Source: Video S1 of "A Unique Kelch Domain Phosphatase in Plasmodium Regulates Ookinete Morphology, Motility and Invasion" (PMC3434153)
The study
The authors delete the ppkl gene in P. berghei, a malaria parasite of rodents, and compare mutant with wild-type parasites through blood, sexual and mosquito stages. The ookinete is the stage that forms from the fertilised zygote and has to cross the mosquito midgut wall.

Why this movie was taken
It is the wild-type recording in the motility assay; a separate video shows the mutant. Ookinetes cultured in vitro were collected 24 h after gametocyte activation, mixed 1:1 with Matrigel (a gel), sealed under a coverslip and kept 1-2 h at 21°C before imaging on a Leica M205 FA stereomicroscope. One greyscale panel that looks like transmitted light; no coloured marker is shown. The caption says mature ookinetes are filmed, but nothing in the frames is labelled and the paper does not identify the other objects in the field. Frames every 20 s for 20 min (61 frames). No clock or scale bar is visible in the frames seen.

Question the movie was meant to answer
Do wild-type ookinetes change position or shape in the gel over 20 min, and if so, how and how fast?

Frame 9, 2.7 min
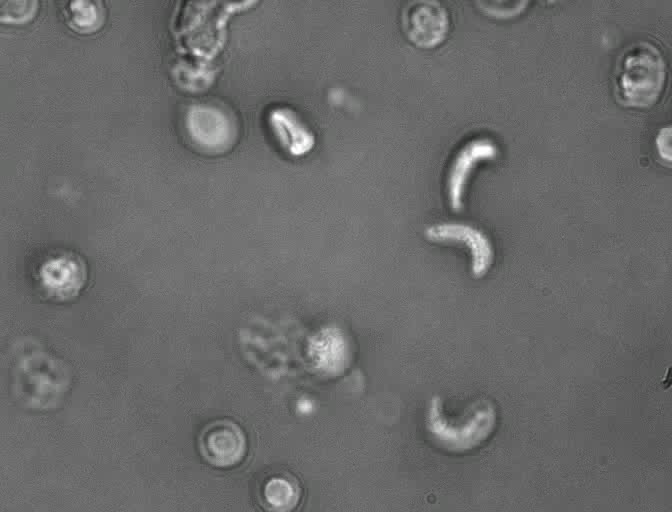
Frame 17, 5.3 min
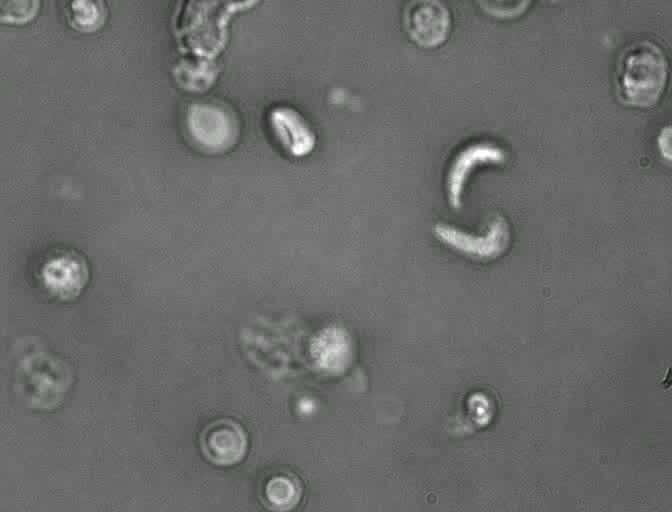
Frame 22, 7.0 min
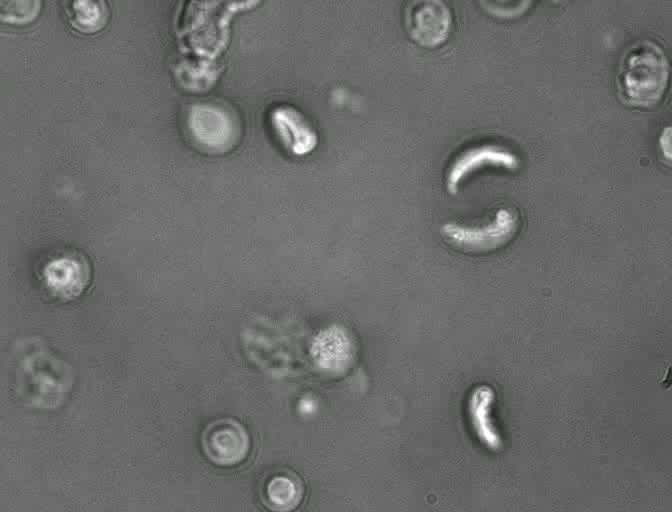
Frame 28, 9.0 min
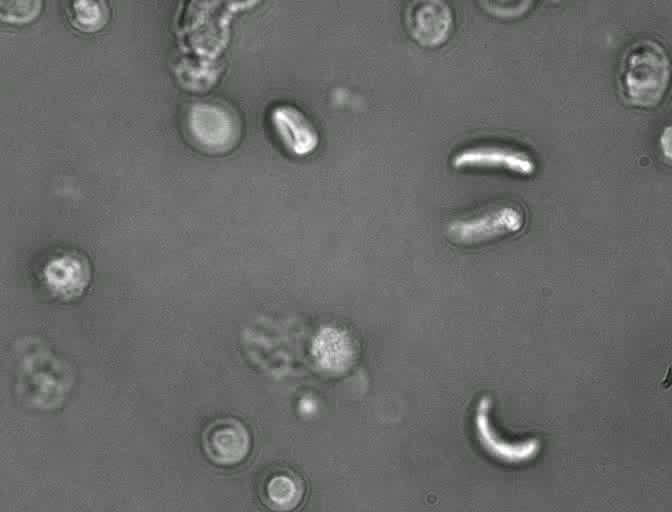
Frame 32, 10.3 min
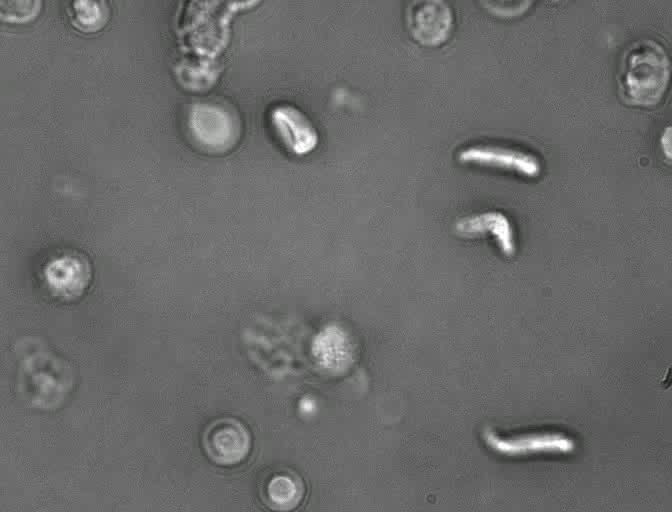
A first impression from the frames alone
The ookinete turns over repeatedly for about 9 min before it translates. Seen: the bow flips near 2 min, between 4.3 and 5.0 min, and again between 9 and 10 min, while the cell stays almost in place. From about 10.7 min it leaves and keeps reversing its bow while advancing. Established: in Matrigel, ookinete advance and helical turning usually go together. Inference: rotation and translation may be separable outputs. With weak or one-sided grip the motor may spin the cell, and translation may begin only after the front engages the gel. The early turns might also be a search movement.

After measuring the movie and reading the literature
One ookinete turns before it advances normally
One of three wild-type malaria ookinetes in this film swings its bent front through what looks like one full turn while its rear is held for 4 min and then creeps, before settling into corkscrew travel that carries it almost three times as far per turn.

Ookinetes normally screw their way through gel, and each turn of the bent cell carries it forward. The first reader saw one wild-type ookinete turn repeatedly for nine minutes before going anywhere. This holds in part, for one of three cells.

First, what went against it. The cell does not stay in place for nine minutes: after 4 min it slips about 20 px, a quarter of its length, then nearly pauses. Its early reversals make one turn, not many. The upper neighbour was also nearly still, but did not turn, so turning while held is not what every slow cell does. The evidence that the swing is a full turn rests on tip brightness, which is bright, dim and bright at the three early edge-on passes (1.83, 1.41, 1.87); that cue does not alternate in later turns or cleanly in the third cell. The frames do read in order as up, bright, down, dim, up, bright, down.

What is seen: for the first 4 min the rear tip stays within a pixel or so while the front sweeps. The first turn advances the cell 28 px in 8.4 min; the next two advance it 76 and 75 px in 4.8 and 5.2 min, whatever segmentation threshold is used. The third cell also turned in about 8.4 min while advancing 111 px, so slow turning by itself is ordinary here.

What is inferred: rotation with poor forward displacement, then normal helical gliding. Rear texture decays to background level while the rear is held, which weakly favours a rolling cell over a bent front circling a still rear. Hidden depth advance is unlikely in the first 4 min, but the cell tilts between about 6 and 10 min, so 28 px is a lower bound.

What is untested: why the rear is held, whether the front ever engages the gel, and whether this is a search. The neighbour's rear lies close until both cells move off at about 6 min, with small background shifts at that time.

The mutant movie shows no rotation and cannot serve as a wild-type repeat. The paper says 'typical corkscrew like motion', and Fig 3E plots uneven tracks without comment; Figs 4 and S4 show no motility.

The idea is known. Forward and rotational motion were measured separately in Matrigel, with pdeδ ookinetes turning on the spot, and stationary rotation is a named mode. What is left is a within-cell change in one wild-type ookinete: a useful illustration, of low novelty.

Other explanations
1. Bent front precessing or actively bending about a rear that does not roll: fits the held rear; weakly disfavoured by the texture test, not excluded. About 15%.
2. Pendulum swing: disfavoured by bright, dim, bright passes and the frame order up, bright, down, dim, up, bright, down, but that cue has no positive control in another cell. About 10%.
3. Normal advance hidden in depth: disfavoured for frames 2-14 (rear fixed in plane, length 79-85 px, rear contrast 2.8 to 2.2). Not excluded for frames 20-32 (rear contrast to 1.5, length 78 to 67 px), so 27.8 px is a lower bound. About 10% for most of the shortfall.
4. Hold caused by contact or a shared gel pocket with the upper ookinete (can be true together with the main explanation): its rear tip lies 35-44 px from this cell's centroid in frames 2-18, and the cells separate around frames 18-24, when both begin to move. Untested; no contact is resolved.
5. Stage or gel disturbance: background steps of about 1.1, 0.5 and 0.65 px at frames 17, 18 and 21, removed by registration and too small to make the motion, but coincident with the first slip.

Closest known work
Nearest: PMC2742896 (opened), P. berghei in 1:1 Matrigel, forward and rotational components measured separately in wild type and pdeδ; round pdeδ ookinetes 'rotate rapidly on the spot', explained by microtubule angle and shape. Same assay and same separability. Differs: altered shape, not a change in time within one wild-type cell.
PMC4286792 (opened): cites Vlachou 2004 for stationary rotation, directional spiralling and straight-segment motility; wild-type Matrigel helix period 1.6 min and pitch 12.6 µm, in vivo 3.7 min and 4.4 µm. Same mode named. Vlachou 2004 was not found in the open set and not read, so a switch may already be shown there.
PMC7471008 (opened): repeats these modes; spinning on the gut surface.
PMC3402405 (opened): 84% of motile wild-type ookinetes helical with the same timing; wild-type '3D exploratory behaviour'.
PMC9839348 (opened): Toxoplasma circular attachment zone proposed to explain rotation.
Left as new: only the measured change in advance per turn and the initially held rear in one wild-type cell.

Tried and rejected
First tracking run failed from wrong start positions, redone. My earlier statement that the neighbour stays within 6 px to frame 20 was wrong: 9.4 px. Tip-brightness cue tested on travel turns and on the third cell: no clean alternation, so it is limited to the early turn. Rear texture test: loss of correlation, suggestive only, because some static spots also have low correlation (0.41-0.62 at short lags). 'Slower turning because held' dropped, as the freely moving third cell turned as slowly. Pinning for the full 9 min dropped. Mutant movie: no rotation. Fig 3E tracks not matched. No micrometre values or handedness derived.

